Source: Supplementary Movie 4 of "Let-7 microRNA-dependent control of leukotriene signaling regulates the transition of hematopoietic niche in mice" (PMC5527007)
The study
The authors delete Drosha, an enzyme needed to make microRNAs, in the vascular endothelium of mouse embryos (Drosha fl/fl; Cdh5-Cre+, called cKO) and examine the blood vessels and the formation of blood stem and progenitor cells. Cdh5-Cre acts from about embryonic day 8 in endothelium of both the embryo and extraembryonic tissues, including the yolk sac.

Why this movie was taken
It is part of a check of heart and circulation in these embryos. It shows the yolk sac of an E11.5 cKO embryo; Supplementary Movie 3 is the matching control. There is one panel, a colour view of unlabelled tissue with no fluorescent marker described, so red colour is natural. No clock, scale bar or labels are visible in the supplied frames; frame interval, playback speed and magnification are not given. The file has 768 frames but only about 384 distinct ones, so many frames are repeats.

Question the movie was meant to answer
What is the state of blood flow in the yolk sac vessels of a cKO embryo at E11.5, compared with a control?

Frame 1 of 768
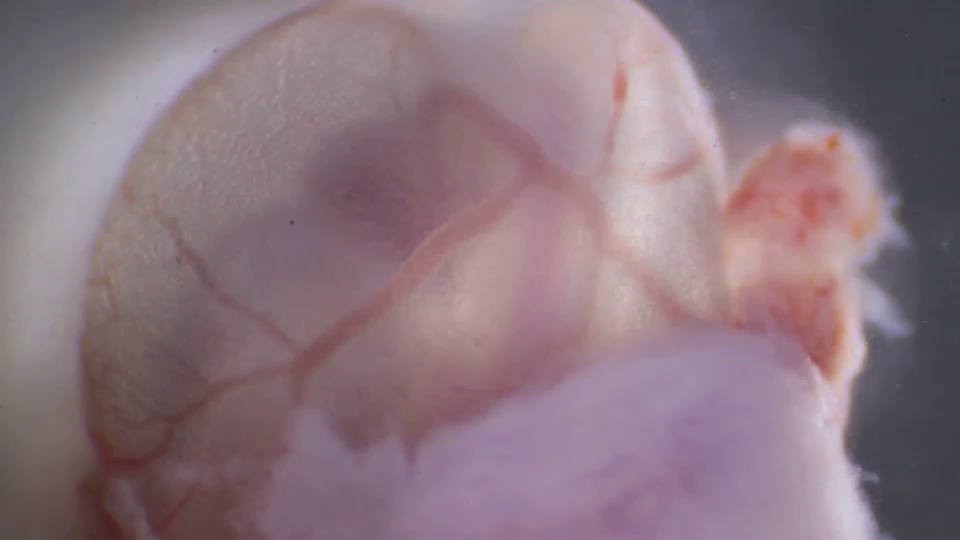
The yolk sac of this E11.5 cKO embryo still carries a branched tree of blood-filled vessels, so its endothelium has formed large vitelline trunks despite the Drosha deletion. The membrane wraps the embryo, whose body shows dimly through it. Pale tissue and a ragged, bloody mass beside the sac are probably maternal or placental remnants left by dissection.

Normally, the embryonic heart drives blood through the vitelline artery into the yolk sac's capillary network, and the vitelline vein returns it. Haemoglobin in the red cells, at this age largely primitive erythrocytes made in the yolk sac, provides the contrast. Flow also shapes the system: in other work, shear stress remodels the early plexus into a hierarchy of vessels and supports blood stem cell emergence. A circulation failure could therefore disturb blood formation indirectly, and the movie tests for that.

Here thick trunks divide into finer branches, which suggests that earlier flow was enough for remodelling. Filling is uneven: one slender branch holds a short, dense pocket of blood beside paler stretches, possibly local pooling, a dilation or a small leak. Blood in a vessel does not prove that it is moving; a single frame cannot show flow, and any defect must be judged against the control.

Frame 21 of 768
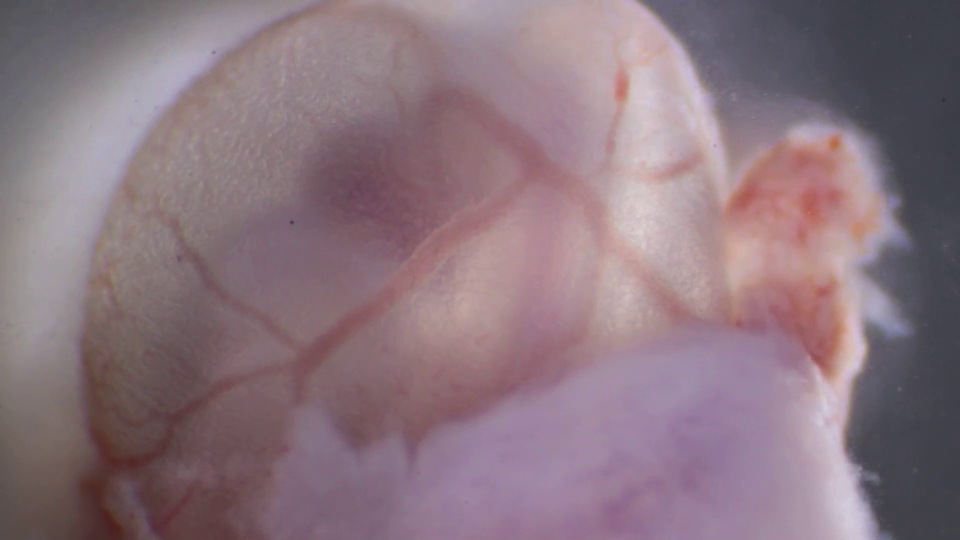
Blood in a fine branch of the yolk sac is sliding slowly back toward its trunk while a blood-rich mass deep to the vessels fills. In the long branch that joins the lower end of the main trunk, a narrow pale gap in the erythrocyte column, probably a plasma-rich stretch, creeps toward the trunk by a little more than one branch width. The membrane beside the branch does not move with it, so the blood is shifting inside the vessel. Individual erythrocytes are not resolved, which is why the evenly packed trunks look still; only an interruption in the column shows the movement.

Over the same frames the deep mass darkens gradually, as a heart chamber would while collecting erythrocytes between contractions, although no beat has yet been seen. Slow movement toward the trunk at this moment could be return flow in a vein or backflow in an artery, and the next contraction should tell them apart.

The dense pocket in the slender branch stays in place with the same outline. That fits local pooling, a dilation or a small leak better than a passing clump of cells.

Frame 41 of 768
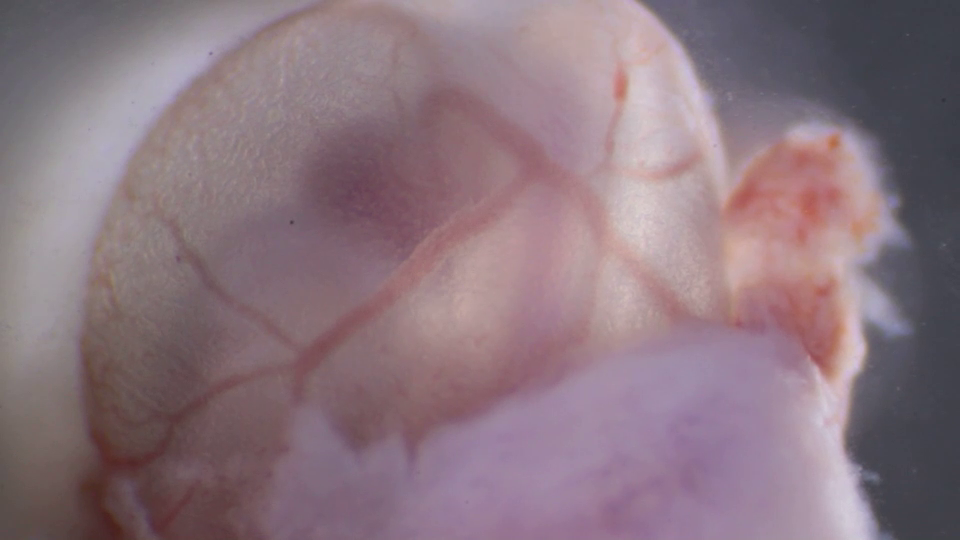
The yolk sac blood is settling to near rest while the deep chamber sits full. The plasma-rich gap in the long branch still slides toward the trunk but covers less distance than before and has almost stopped, and the deep blood-rich mass darkens only slightly more. Blood that slows as a chamber reaches its fullest suggests that the driving pressure has run down between two heartbeats, so this is probably late filling in a slow rhythm and not standstill.

Right at the end, a second patch of deep tissue, lying under the main trunk next to the dense mass, begins to pale. It could be another chamber starting to contract, while the dense mass remains full.

The pocket in the slender branch has kept its place and shape across both intervals, which further weakens the idea of a clump of erythrocytes passing through. Blood held in a local dilation, a stalled segment or a small leak remains more likely, but one static pocket cannot stand for a network in which blood elsewhere is moving.

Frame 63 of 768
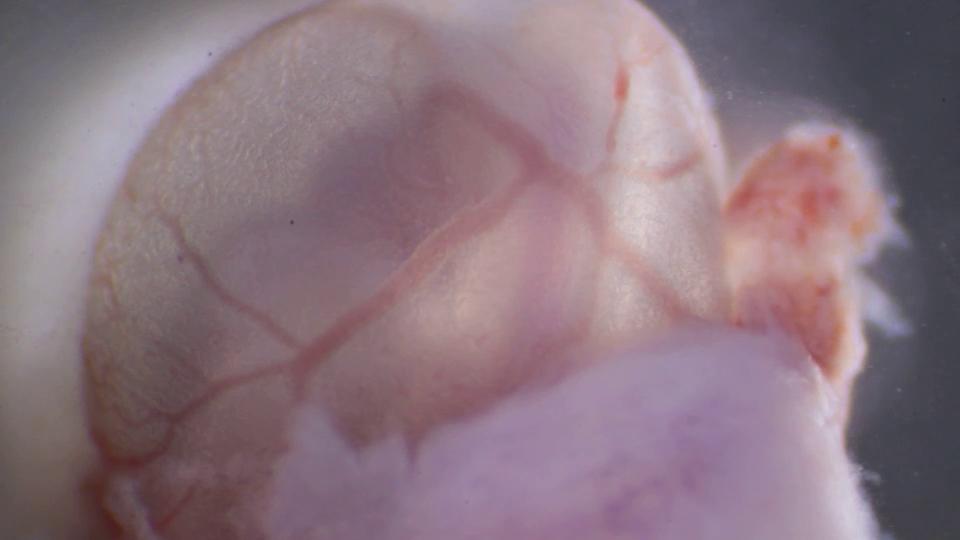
The embryo's heart contracts, and the beat drives blood outward through the yolk sac. The deep patch under the main trunk pales first; about twelve frames later the larger dense mass beside it empties within roughly ten frames and stays pale. As the first patch pales, part of the larger mass darkens slightly, as if receiving its blood. That order fits an atrium emptying into a ventricle, so the large mass is probably the ventricle. In vertebrate embryos the atrioventricular canal delays the impulse between the two (PMC3439475).

With ventricular emptying, the plasma-rich gap in the long branch reverses and leaps about three branch widths away from the trunk. The inner end of the column in the side branch near the slender vessel also withdraws outward, toward the sac edge. Blood in these branches therefore moves away from the trunk fork at ejection, so they are probably fed by the vitelline artery.

The trunks show no consistent widening; the beat only nudges the sac. The slender branch pales slightly at its base as its column deepens, while its dense pocket stays put.

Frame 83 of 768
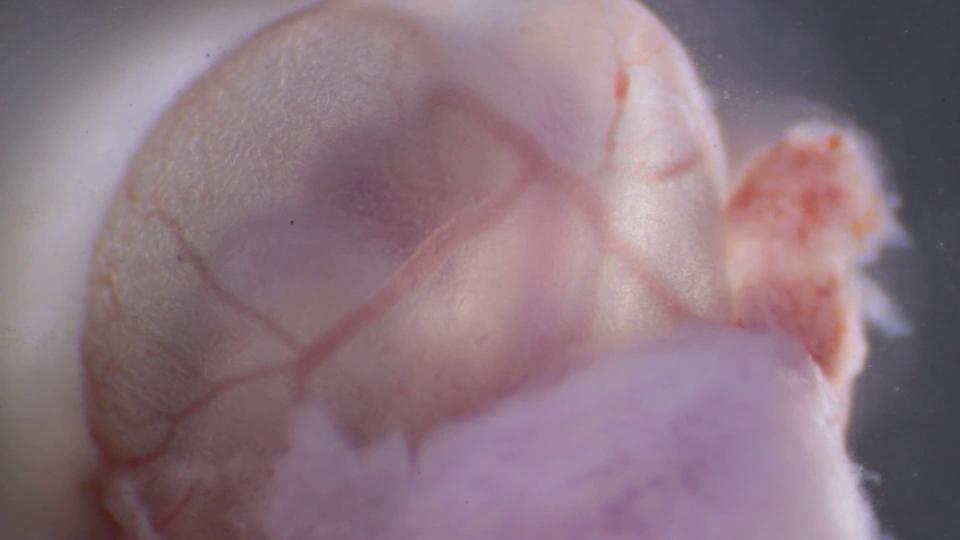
The embryo's heart relaxes and refills, and the blood it has just pushed into the yolk sac begins to come back. The smaller chamber under the trunk has already regained most of its erythrocytes, while the probable ventricle stays pale for most of this interval and then darkens quickly, to about half its full depth by the end. Filling of the ventricle starts without another visible atrial contraction, so this first part is probably passive.

The plasma-rich gap in the long branch coasts outward a little further, stops, and turns back toward the trunk just before the ventricle darkens. Forward movement after ejection followed by reversal in the same vessel is backflow, not a separate venous return. Leaky closure at the outflow, where the embryonic heart still relies on cushions, or elastic recoil of the filled vessels could cause it; the movie does not distinguish them.

The trunks do not visibly change calibre or colour. The dense pocket keeps its outline in the slender branch, so its blood takes no visible part in this exchange.

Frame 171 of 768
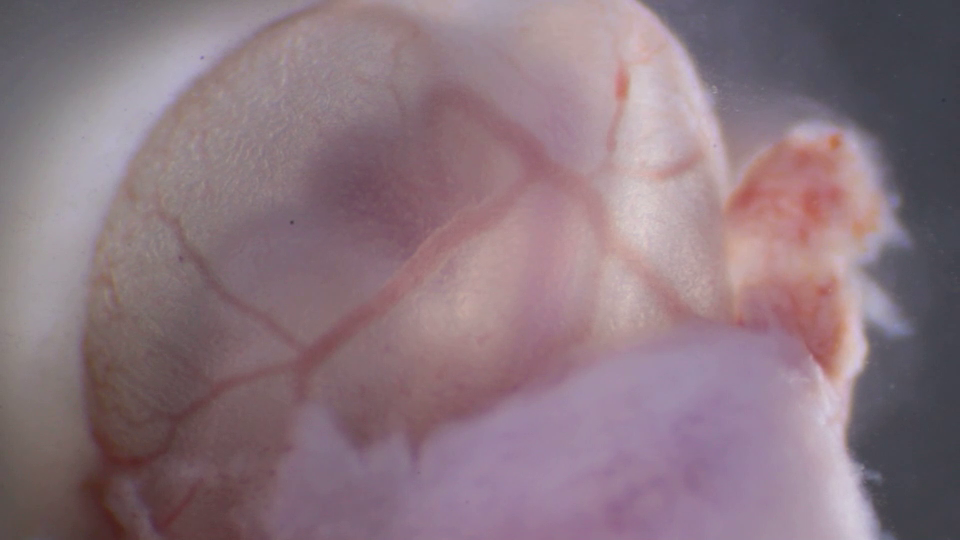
A second complete heartbeat moves blood through the yolk sac in the same order as the first. The probable ventricle finishes filling and stays full, the smaller atrial patch pales, and the ventricle empties about twelve frames later and is half refilled by the end. Repetition of the same sequence makes rocking of the embryo very unlikely. The real rate is unknown, and a slow rhythm could simply reflect cooling after dissection.

In the long branch, the plasma-rich gap first slides back toward the trunk, then is thrown outward by about three and a half branch widths at ejection, and is returning again at the end. It did not slip back as far before this beat as before the previous one: its innermost position is now about one branch width further from the trunk. The column is therefore not merely rocking; most of each stroke is lost to backflow, but a small part is kept as forward flow.

The side branch follows the same rhythm: its column creeps inward during filling, withdraws outward at ejection and is starting inward again. The pocket in the slender branch persists, so lasting retention of blood there remains likely.

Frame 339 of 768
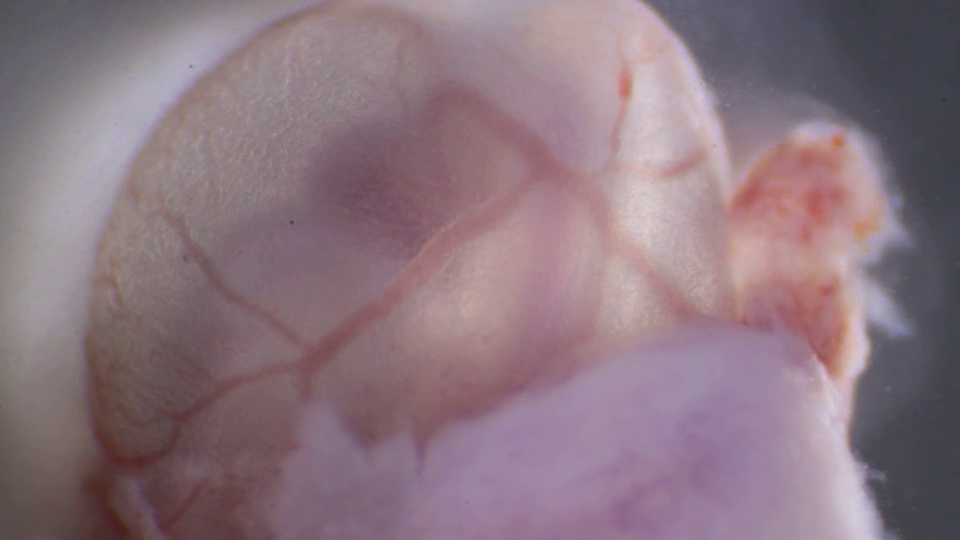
The embryo's heart is keeping a repeating rhythm, and each beat ratchets yolk sac blood outward. Two more contractions occur here, each with the atrial patch paling about twelve frames, or a seventh of a cycle, before the ventricle empties. The ventricle fills gradually, empties abruptly, stays pale for roughly a third of the cycle and is darkening again by the current frame. The cycle lasts about 84 frames, so the rhythm is regular although the beat rate remains unknown. A steady interval between the chambers shows that conduction from atrium to ventricle is working.

The plasma-rich gap in the long branch leaps outward by between three and four branch widths at each ejection and slides back by two to three, so it ends this interval about two branch widths further out, toward the sac edge. Flow in this branch is pulsatile, strongly reversing, and slightly forward on balance.

The vitelline trunks show no consistent pulse in calibre, since their dense blood can shift without changing their width. The dense pocket remains through these further beats, so blood there is probably retained.

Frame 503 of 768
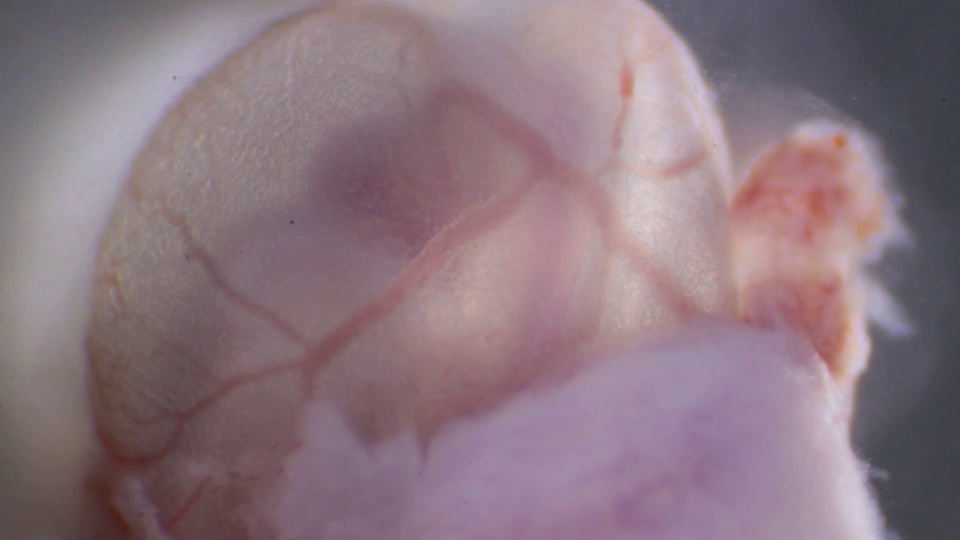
The embryo's heart is holding a steady beat, so its pacemaker, its conduction from atrium to ventricle and its muscle still work. The ventricle empties twice more within roughly ten frames each time, always after the atrial patch has paled, and refills to the same depth of haemoglobin colour. The cycle is now about 82 frames, with no slowing or weaker emptying. This fits the genetics: Cdh5-Cre should delete Drosha in endothelium, probably including endocardium, while largely sparing the muscle that contracts.

Each ejection still drives the plasma-rich gap in the long branch outward by a little over three branch widths, and most of that is lost again as the ventricle refills. The gap finishes about two branch widths further from the trunk than it started, so the small forward balance persists. Its stroke is close to that of earlier beats, which means the heart's push is still reaching this part of the sac.

The side branch column keeps moving in and out at its inner end in time with the beat, while its thick outer end stays the same. The slender branch's pocket remains dense after these further beats, supporting blood retention there.

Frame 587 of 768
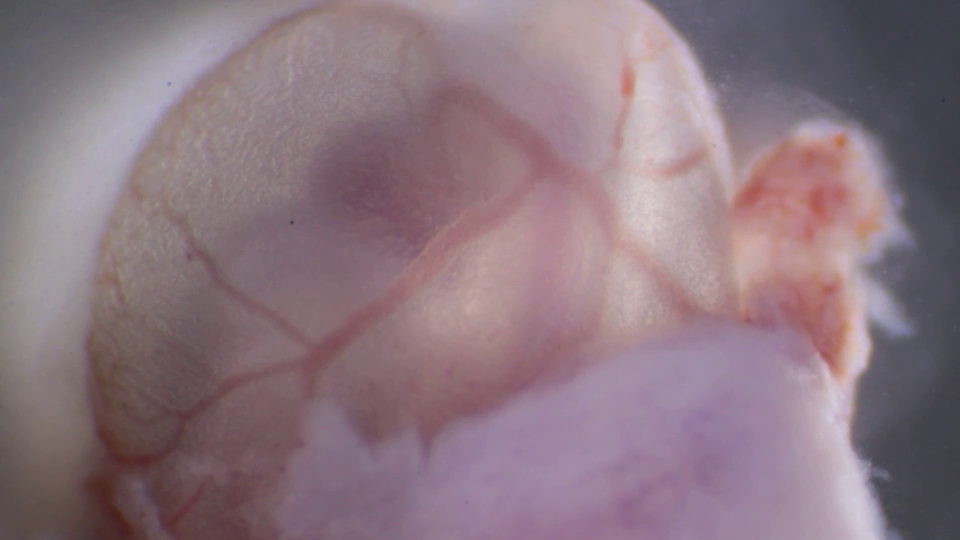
The embryo's heart is still pumping with no sign of failing. One more beat occurs: the atrial patch pales, the full ventricle empties about twelve frames later, stays pale and is half refilled by the current frame. Its contrast between full and empty is the same as in earlier beats, so neither progressive distension nor weakening is evident.

The yolk sac blood answers the beat as before. The plasma-rich gap in the long branch slides toward the trunk through the long filling phase, is thrown outward by about three branch widths at ejection, and has just begun to return. Compared with the same phase one beat earlier it lies about one branch width further out. In the side branch next to the dense pocket, the inner end of the column creeps inward, withdraws toward the sac edge with the ejection and starts inward again. What looks like a broken or even column there is thus a phase of each stroke, not uneven clusters wandering through.

The trunks show no consistent change in calibre. The dense pocket stays in place, so retained blood persists beside blood that is clearly mobile.

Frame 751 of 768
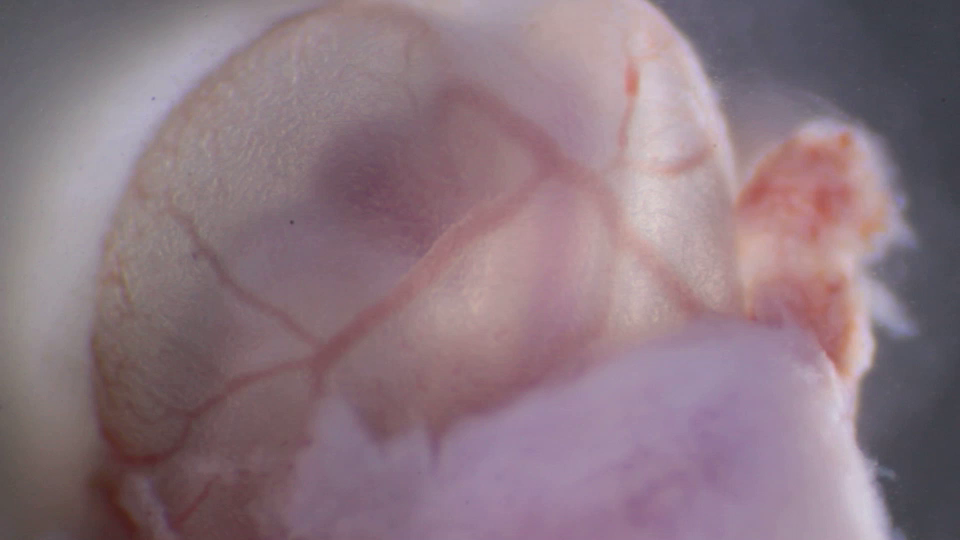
The embryo's heart keeps its rhythm and stroke to near the end of the movie. Two more beats follow the same order, atrial patch first and ventricle about eleven frames later, and the ventricle refills to almost the same depth of haemoglobin colour. The cycle has shortened slightly over the recording, from about 85 to 81 frames, so the rhythm has quickened if anything, perhaps because the specimen warmed.

The plasma-rich gap in the long branch is driven outward by three branch widths at the first ejection here, slips back by less than two, and after the second passes toward the outer end of the branch, where it can no longer be followed. Over eight earlier ejections its resting position has advanced by about eight branch widths, or one per beat. This is real perfusion of the branch, but slow, because about two thirds or more of each stroke returns.

The side branch column keeps its in-and-out movement, and the specimen's slow drift cannot explain it because the drift is not timed to the beat. The slender branch still holds its dense pocket. Loss of endothelial Drosha has therefore not abolished heartbeat, branched vessels or yolk sac blood movement in this embryo.

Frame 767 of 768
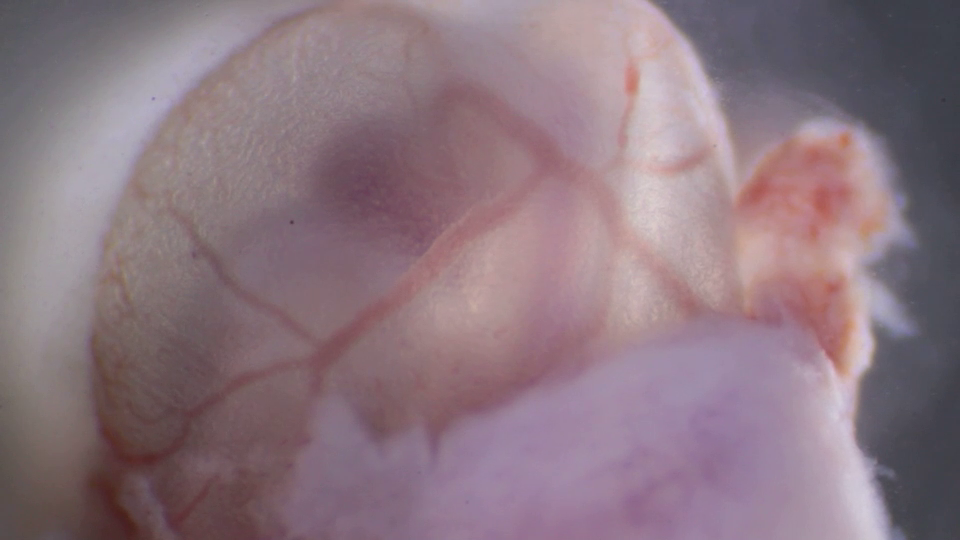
The embryo's ventricle completes its filling as the movie ends. It darkens a little further and approaches the full state seen before each earlier contraction, with no atrial or ventricular emptying in this stretch. This is no sign of arrest: the interval covers only about a fifth of the usual cycle and falls between two beats.

The yolk sac blood is in its backflow phase. Another plasma-rich gap in the long branch slides toward the trunk, as the first one did whenever the ventricle was filling. The trunks keep their calibre, and the slender branch still holds its dense pocket, now present through every beat, so lasting retention or a small leak remains the likeliest reading.

Overall, this cKO embryo shows atrium and ventricle probably beating in sequence, a remodelled vascular tree, and yolk sac blood that moves outward at each ejection and partly returns. The matching control also shows an early-emptying patch, then a large chamber, and blood that shifts outward and drifts back in its branches. The reversal is therefore not peculiar to the mutant, and it may come from the dissected, probably cooled state of both embryos.

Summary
The embryonic heart normally pumps erythrocytes through the vitelline artery into the yolk sac, and the vitelline vein returns them. In this E11.5 cKO embryo, the endothelium has formed branched, blood-filled vitelline trunks that keep their calibre from frame 1 to frame 767. Beneath them the heart beats nine times. A smaller deep patch, probably atrium, pales first (frame 41 in the first beat), and about twelve frames later a larger blood-rich mass, probably the ventricle, empties within roughly ten frames (frame 53). The ventricle stays pale for about a third of the cycle, then refills. The cycle shortens slightly, from about 85 to 81 frames, without weakening. Yolk sac blood moves with each beat. A plasma-rich gap in one long branch leaps about three to four branch widths away from the trunk at every ejection, slides two to three back during filling, and so advances about one width per beat. One slender branch keeps a dense pocket of blood throughout. Real time is unknown.

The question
The movie shows that blood does flow in the yolk sac of this cKO embryo. Flow is pulsatile and reversing: outward at ejection (frames 53 to 75, and again after 138, 223, 307, 390, 471, 554, 636 and 716), backward between beats. The main trunk, the trunk beyond the fork and three branches show the same phase, outward from the fork, so this tree is probably arterial. Tissue beside the vessels does not move in this way. Net forward flow is established only in the long branch, because only there could one gap be followed for eight beats. The matching control, Supplementary Movie 3, shows the same order of deep emptying and the same outward shift and backward drift in its branches. The two therefore agree in kind, and no gross circulation defect is evident. Speed and volume cannot be compared, since timing and magnification are not given, net flow was not traced in the control, and there is one embryo of each genotype.

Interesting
First, about two thirds or more of each stroke in the long branch flows back. Immature outflow cushions, vessel recoil, a slow heart or a broken placental connection after dissection could explain it. The control reverses too, so I doubt that it is a Drosha effect. Doppler or tracking of fluorescent erythrocytes at 37 °C, in artery and vein of several embryos, would test this. In Mlc2a mutants, where erythroblast movement is limited and oscillatory, the yolk sac fails to remodel (PMC11137303); the hierarchical tree here suggests that earlier flow was better than that.

Second, the atrial patch empties about a seventh of a cycle before the ventricle at every beat. Embryonic atrioventricular canal muscle normally causes such a delay (PMC3439475), so conduction appears intact, as expected if Cdh5-Cre spares the muscle. The chamber identities are inferred from order and timing; ultrasound would confirm them.

Third, the slender branch keeps a dense pocket of blood while blood nearby moves with each beat. It could be a dilation, a stalled segment, a small leak from fragile endothelium, or damage from dissection. Persistence is clear, but its cause is not. Endothelial (PECAM1) and erythroid (TER119) staining, plus injected dextran in several cKO and control sacs, would separate these.

